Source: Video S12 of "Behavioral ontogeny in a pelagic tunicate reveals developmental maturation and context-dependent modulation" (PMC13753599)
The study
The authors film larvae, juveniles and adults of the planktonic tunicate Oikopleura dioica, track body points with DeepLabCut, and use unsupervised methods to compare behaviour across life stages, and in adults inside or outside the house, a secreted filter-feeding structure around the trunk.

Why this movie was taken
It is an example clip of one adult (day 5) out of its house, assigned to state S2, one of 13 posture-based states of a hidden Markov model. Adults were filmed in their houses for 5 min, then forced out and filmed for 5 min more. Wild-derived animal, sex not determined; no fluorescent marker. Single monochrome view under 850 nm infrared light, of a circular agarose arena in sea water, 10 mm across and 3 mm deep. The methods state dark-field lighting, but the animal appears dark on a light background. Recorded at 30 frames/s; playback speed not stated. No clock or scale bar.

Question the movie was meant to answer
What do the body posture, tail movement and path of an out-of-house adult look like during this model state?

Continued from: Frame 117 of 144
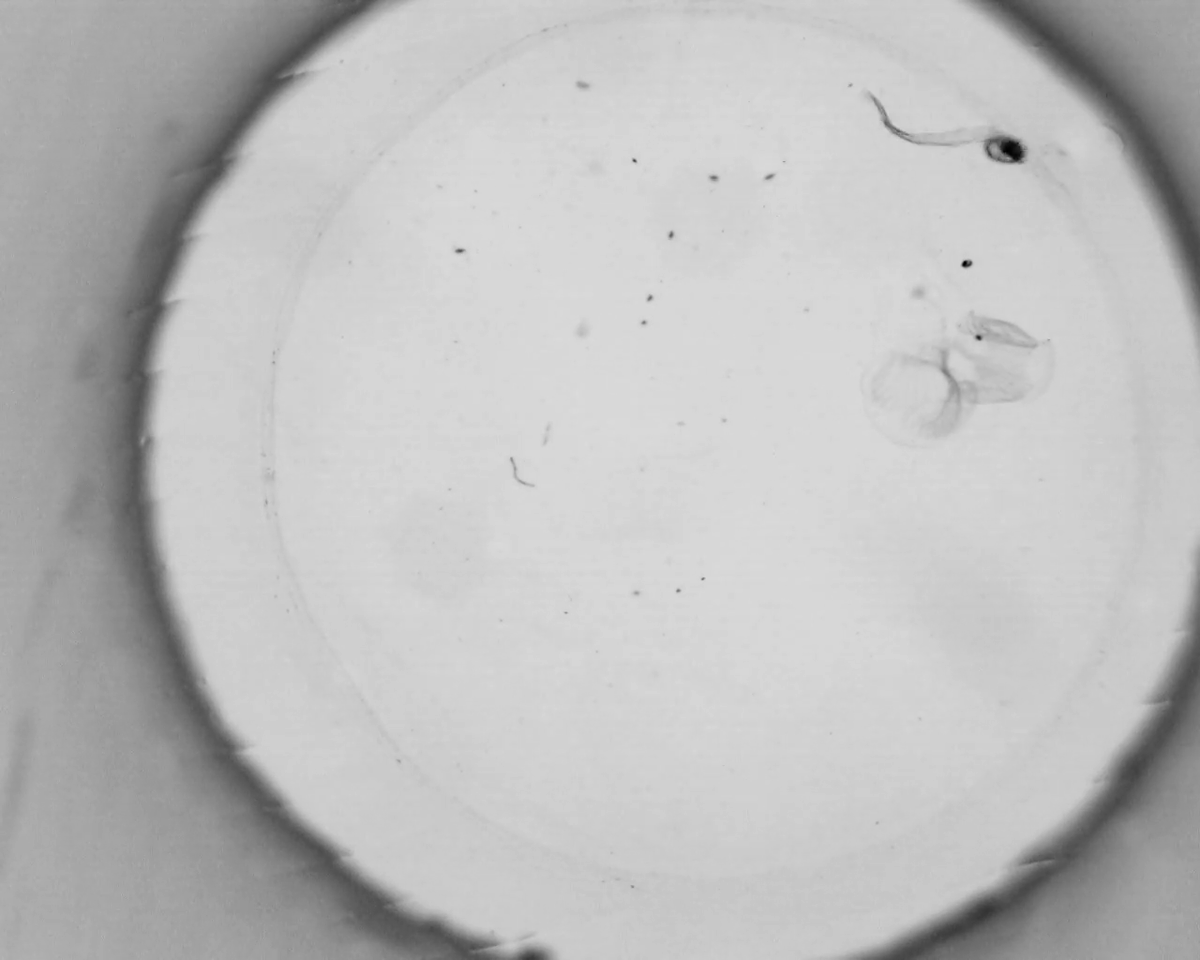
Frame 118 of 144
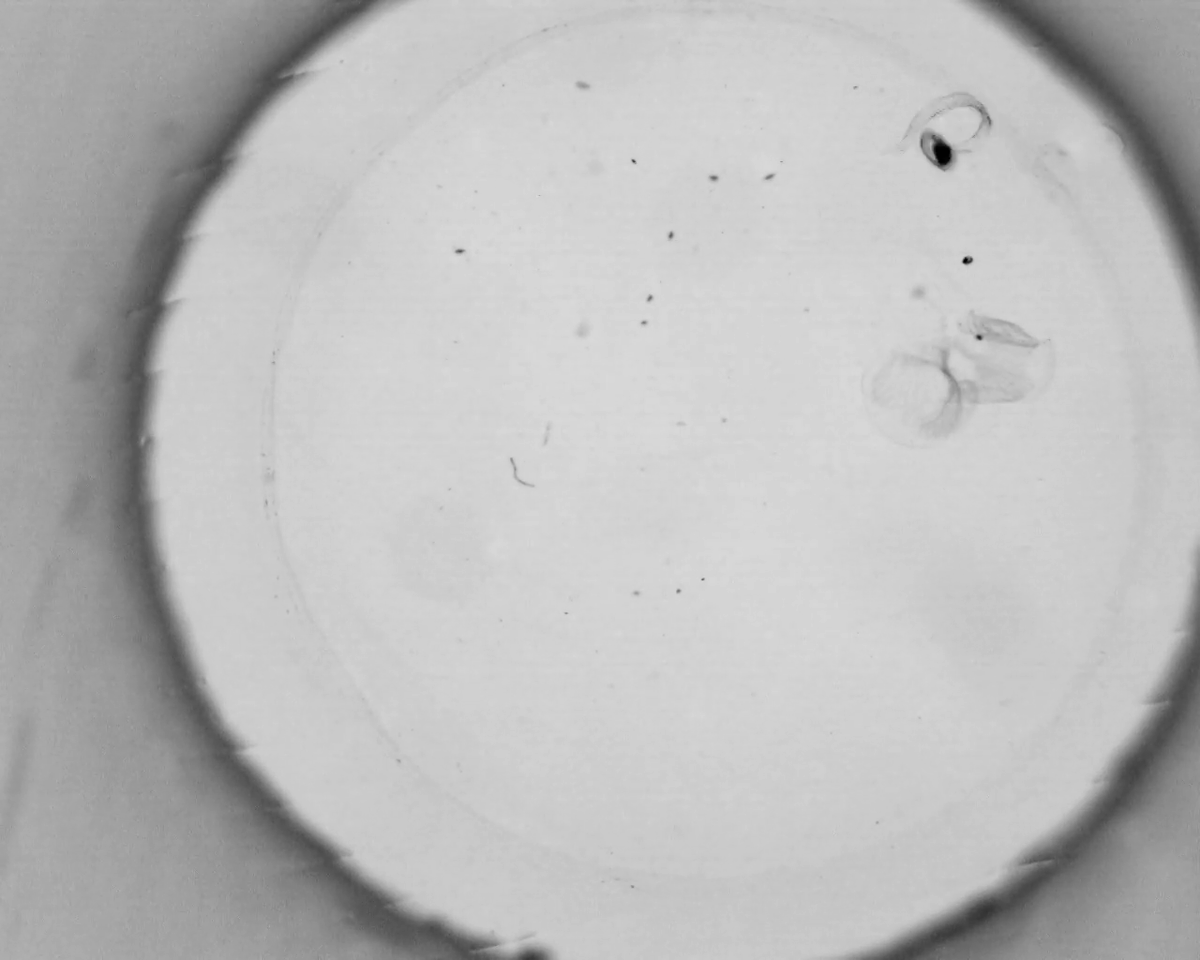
The adult's motor circuit fires again without a rest, coiling the tail only three frames after the last coil, or 0.1 s if playback is real time. In one frame the trailing S closes into a wide, nearly complete loop over the trunk. The trunk jumps about 0.65 mm inward, toward where the tail had been lying, near 20 mm/s, and its axis turns by roughly 45°.

Coils near frames 103 and 115 also came with quick trunk jumps. A likely cause is strong drive to one muscle band: as the long tail is drawn in against water drag, the trunk is pulled toward it, so much of the jump may be recoil that the opening stroke could undo. The distal bend in my last note may therefore have been part of the lead-in to this stroke rather than leftover force.

One side of the loop looks darker and narrower, probably because the flat tail blade is twisted toward edge-on. The particle above the probable house shifts about 0.04 mm toward the animal, consistent with a weak tail-driven current.

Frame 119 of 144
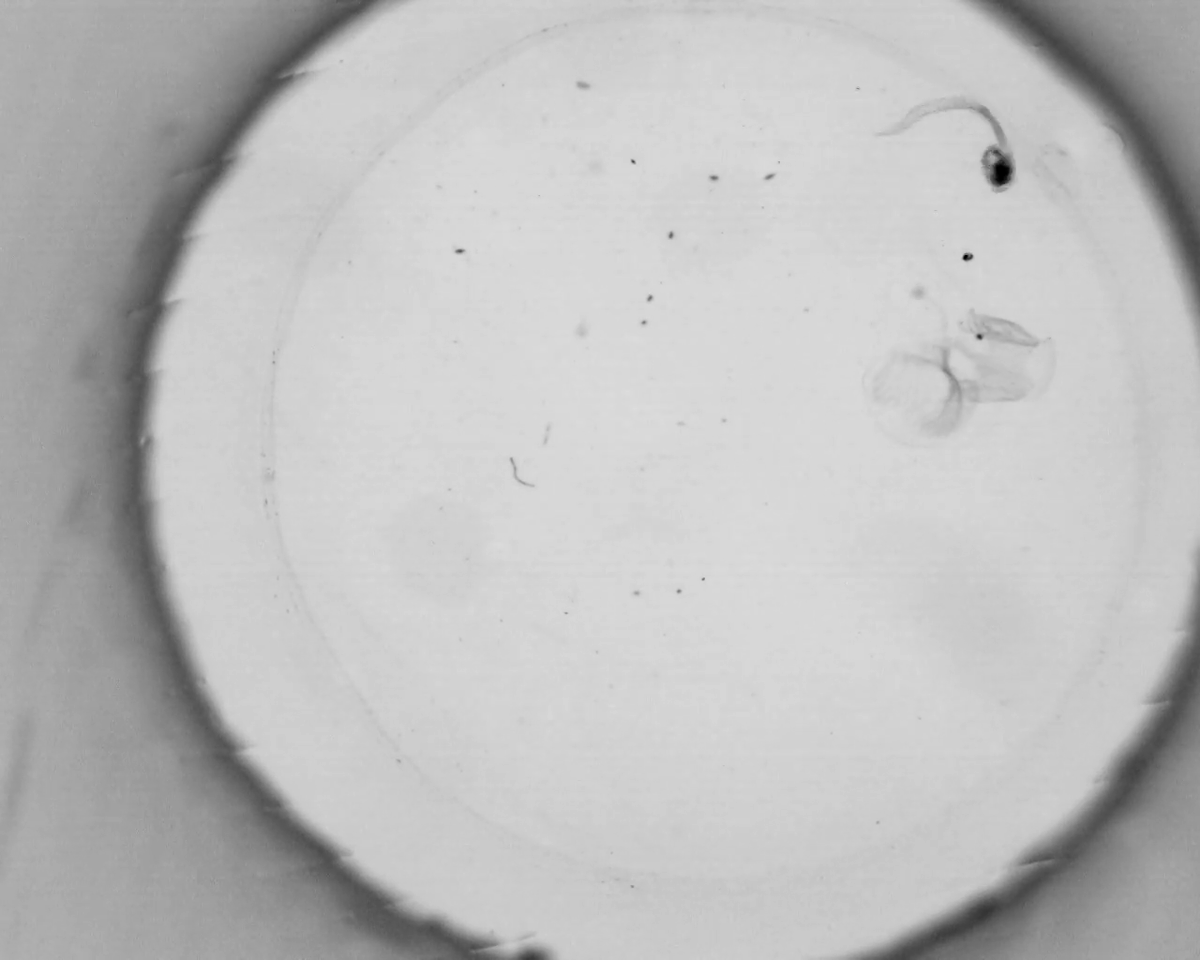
The adult now opens its coil, and the release undoes much of the jump that came with the closing. In one frame the near-complete loop unfolds into an arch that bends mainly near the tail base and reverses slightly toward the tip. The trunk is thrown about 0.6 mm back toward the arena edge, near 18 mm/s if playback is real time, while its axis turns by only roughly 20 to 25°.

This supports the recoil idea in my last note: drawing the tail in pulls the trunk toward it, and sweeping it out pushes the trunk away, so the stroke pair gives little net travel. The opposite muscle band probably drives the opening, helped by notochord recoil, and the distal reversal fits a bend that reaches the tip late.

The darker gut-and-gonad end leads only obliquely, suggesting the trunk is partly swung sideways. The particle above the probable house shifts about 0.03 mm toward the animal, as expected from a weak current.

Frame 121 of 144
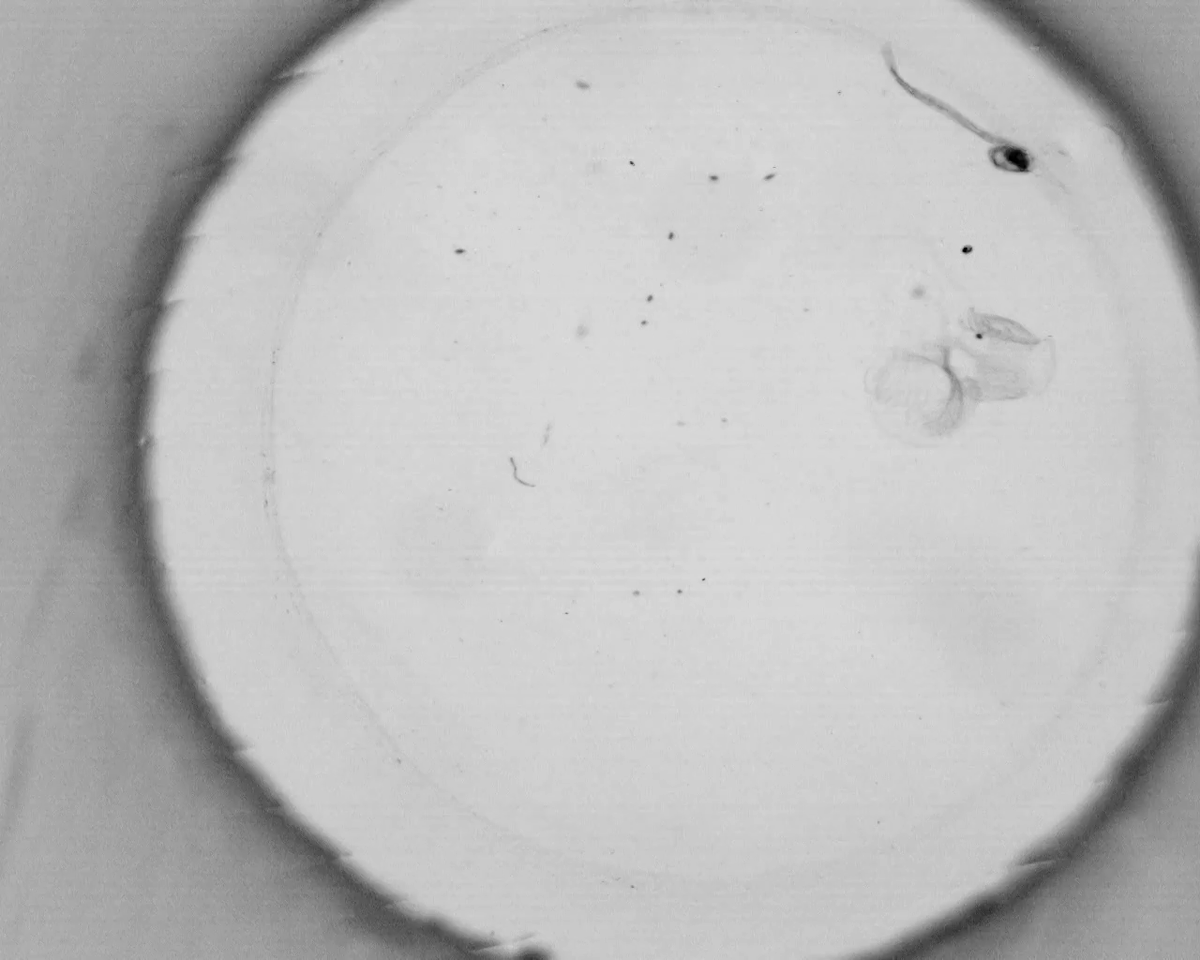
The adult finishes opening its tail, and this phase of the stroke mostly turns the trunk in place. Between frames 119 and 120 the trunk swings through roughly 75°, then by frame 121 swings back by roughly 20 to 25°, while shifting only about 0.1 mm per frame. In the first step the tail tip sweeps the opposite way, which fits a flexing tail base: water drag on the long blade resists its sweep, so the trunk counter-rotates. In the second step trunk and tail turn the same way, as the bend leaves the base.

The bend near the tail base moves to mid-tail by frame 120 and flattens by frame 121, while the small distal reversal grows into an opposite hook. This supports a bend travelling toward the tip, probably from delayed recruitment of the two muscle bands. The hook curves into the sweep, whereas a tip merely dragged behind would curve away, so active distal contraction or stored elastic force probably contributes.

A speck beyond the tail tip drifts about 0.17 mm away, and the particle above the probable house moves about 0.07 mm toward the animal, consistent with a tail-driven current.

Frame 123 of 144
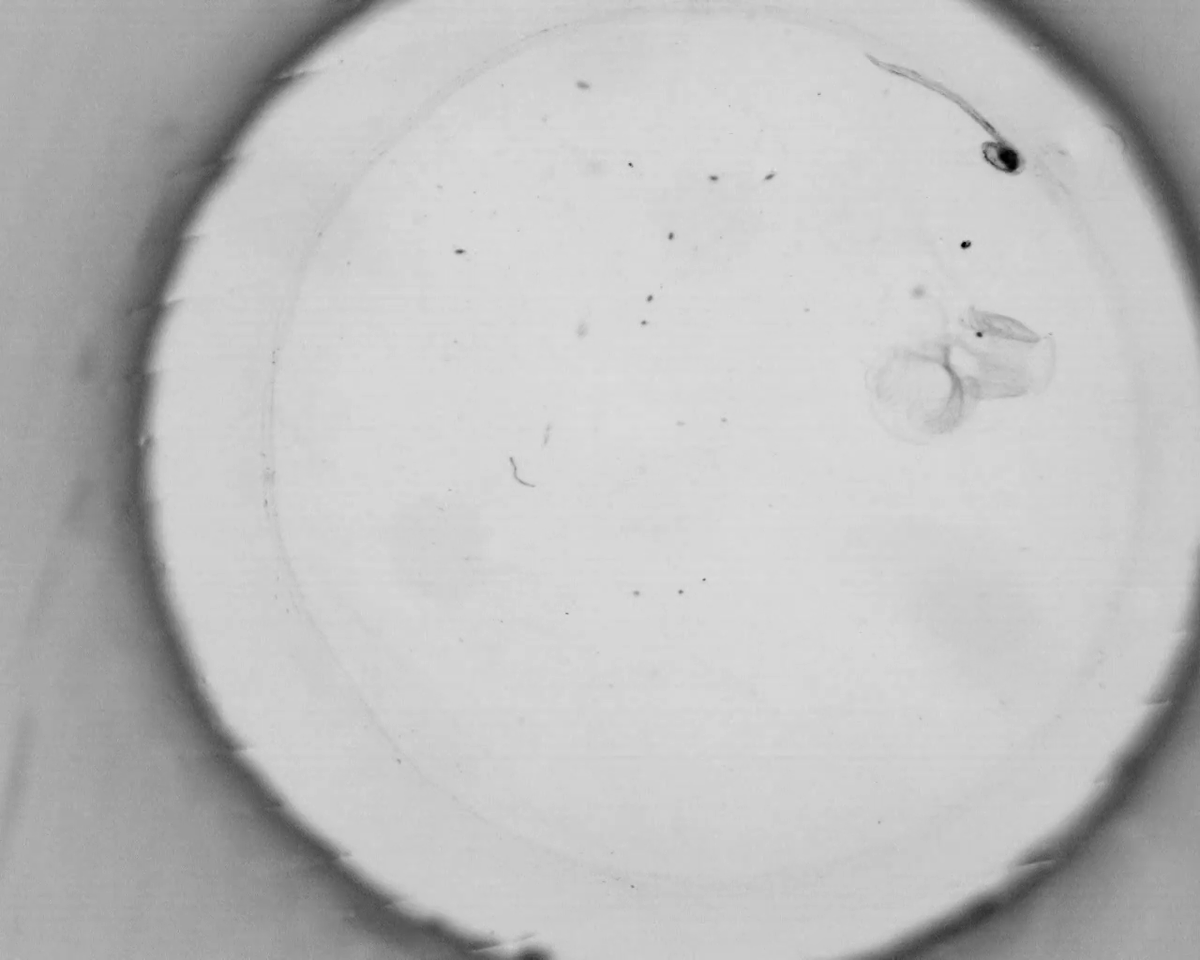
The adult gives another, weaker stroke, and it mostly flicks the trunk rather than carrying the body. By frame 122 the tail has bent sharply near its base, opposite in sense to the hook at its tip, and the trunk has swung roughly 50 to 55° while shifting about 0.2 mm. By frame 123 it has swung most of the way back, the tail has eased into a shallow arch bent farther along, and net travel is only about 0.1 mm.

The rest of the tail moves little. Its length and flat blade probably make it an anchor in the water, so contraction near the base turns the small trunk instead. The bend again passes from base to mid-tail, as after frame 119, but no coil precedes it in the sampled frames, suggesting lower drive, although a fast one could be missed.

A speck beyond the tail tip keeps moving away by about 0.2 mm, and the particle above the probable house creeps toward the animal, so water is still being moved.

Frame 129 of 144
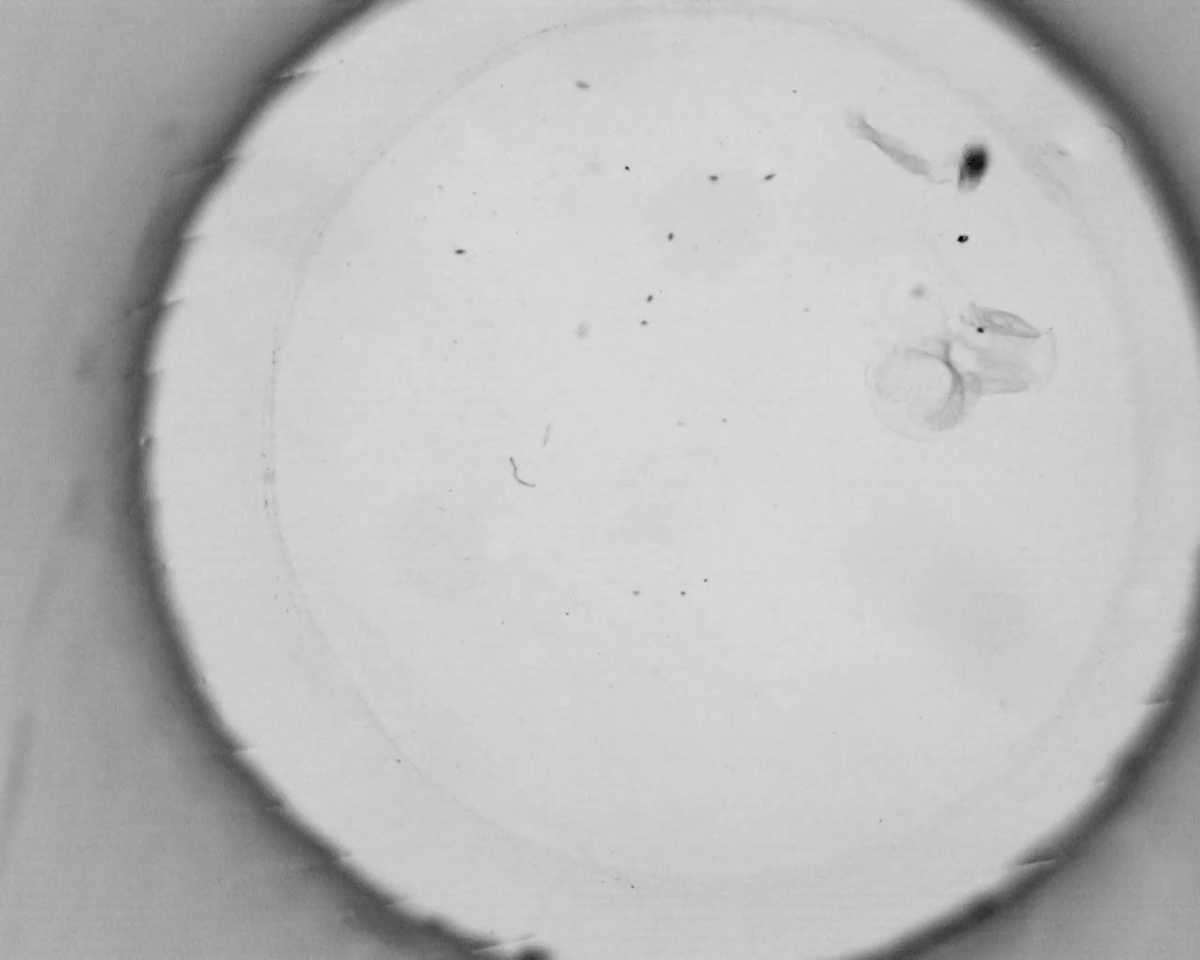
The adult's motor circuit fires one small flick, falls almost silent for about 0.1 s if playback is real time, then starts a stronger stroke. At frame 124 the tail arch deepens near its base and the trunk tips, then swings back by frame 125. Through frame 127 trunk and tail barely move, so the fading strokes ended in another short lull, not a long pause.

At frame 128 the tail snaps into an S, its tip drawn toward the trunk, and by frame 129 it has swept out again, blurred by speed. The trunk turns in the same sense in both steps, very roughly 110° in all, but travels only about 0.3 mm in the second. The S again suggests delayed alternation of the two muscle bands. Unlike the last flick, this turn is not yet undone, so it may be reorientation.

The speck beyond the tail tip had slowed overall, as expected if the current weakened during the lull.

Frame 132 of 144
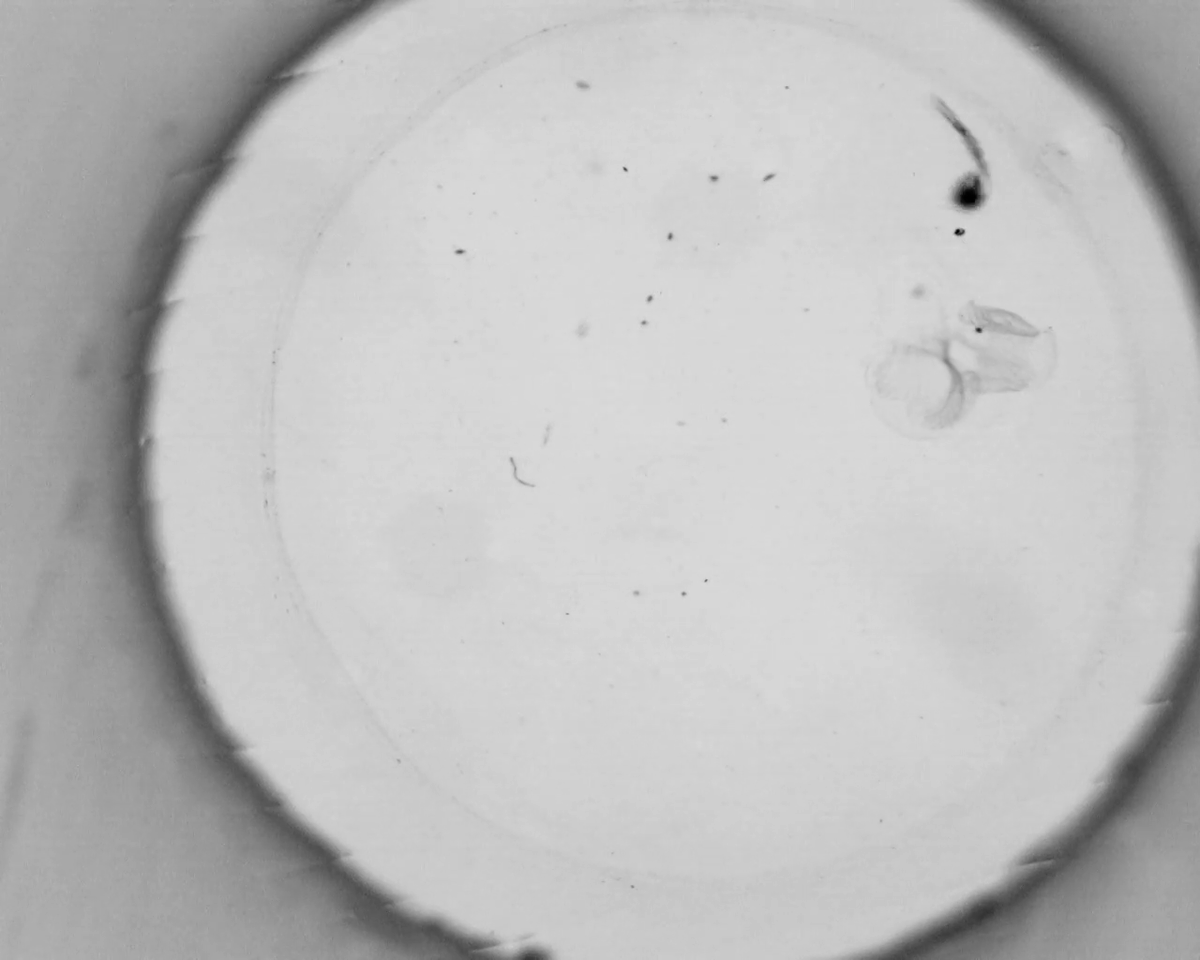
The adult continues this stroke with another coil-and-release, again moving its trunk back and forth more than forward. By frame 130 the trunk has swung back about 65°, undoing more than half of the last turn, while shifting only about 0.2 mm, and the tail is almost straight, its flat blade showing as two faint parallel edges. One frame later the tail has curled into a blurred partial loop and the trunk has jumped about 0.35 mm toward where the tail had lain. By frame 132 the tail has opened to an arch and the trunk has moved back about 0.25 mm toward the arena edge and the probable house.

This repeats the pattern of frames 118 and 119, supporting recoil: one muscle band probably draws the tail in, then the opposite band and notochord elasticity open it. A short dark bar crosses the loop at frame 131, probably the blade seen end-on where it bends in depth, so the body is probably rolling. The rounded trunk at frame 132 is probably tipped, so its final heading is unclear and the earlier turn cannot be called a lasting reorientation.

The particle above the probable house creeps about 0.06 mm toward the animal, consistent with continued stirring.

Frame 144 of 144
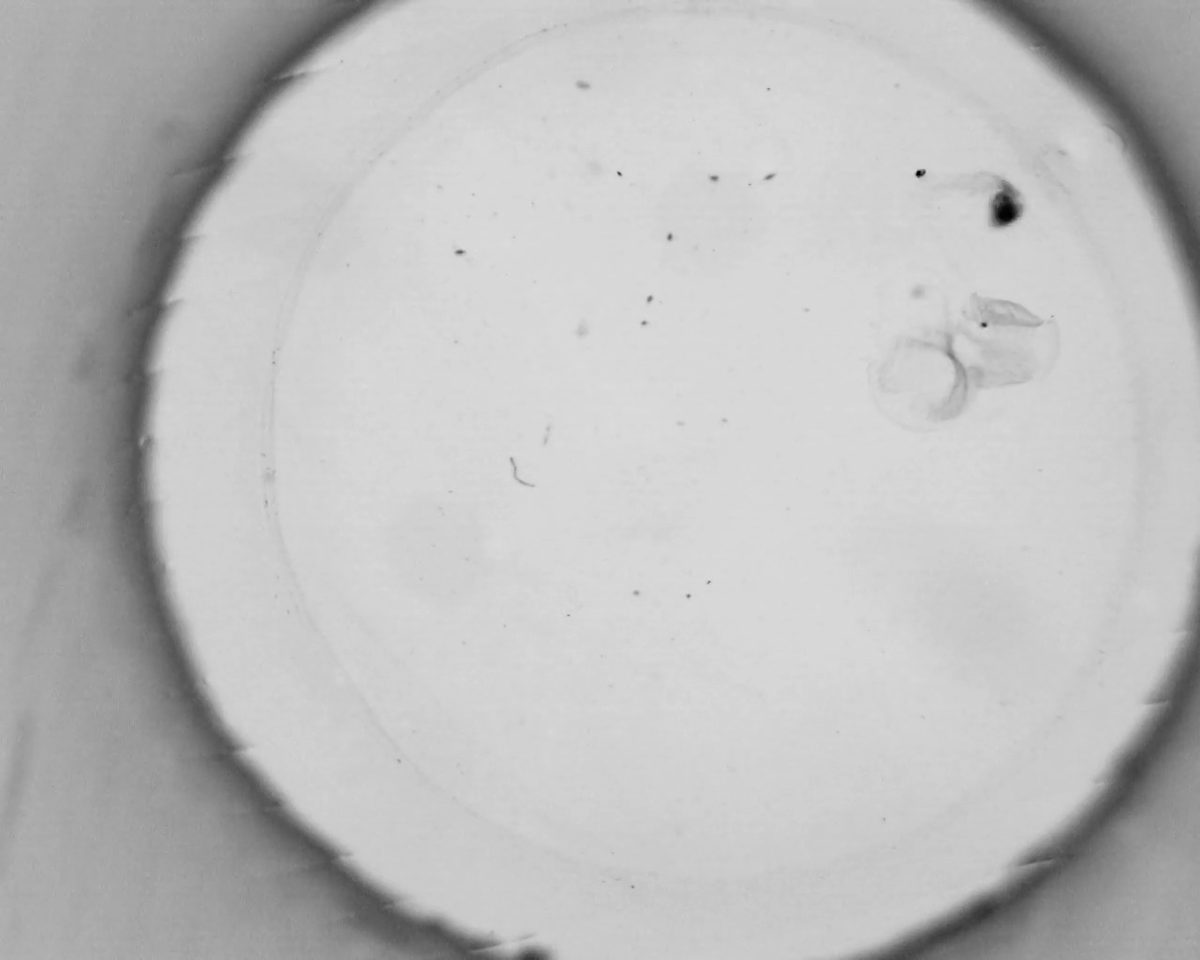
The adult keeps beating with its body tilted, falls still for less than 0.1 s, then resumes sweeping strokes until the clip ends. From frame 132 to 134 the trunk jumps about 0.3 mm away from the probable house and back. At frame 137 the foreshortened tail has passed to the other side of the trunk, which jumps about 0.35 mm the opposite way; by frame 138 both are nearly back. A short dark bar crosses the tail in most of these frames, probably the blade seen end-on, as early in the first bout, so the bends run largely toward or away from the camera and the motor circuit stays active. Only from about frame 138 to 140 does the body nearly rest, while its outline lengthens, probably as it tilts back toward the image plane.

At frame 141 the tail swings out away from the arena edge. It is hooked by frame 142 and arched again by frame 144, and the trunk ends about 0.35 mm from its frame 140 position, toward the probable house. Strong alternating muscle drive has probably resumed, though beats between frames could be missed.

The particle above the probable house moves up to the trunk, fastest just after the frame 137 stroke, then is carried about 0.55 mm past it, probably by the tail's current. It approaches the darker gut-and-gonad end, which makes ciliary inflow to the mouth less likely. Overall, this S2 clip combines pauses with bursts of bending that mostly turn and rock the animal locally.

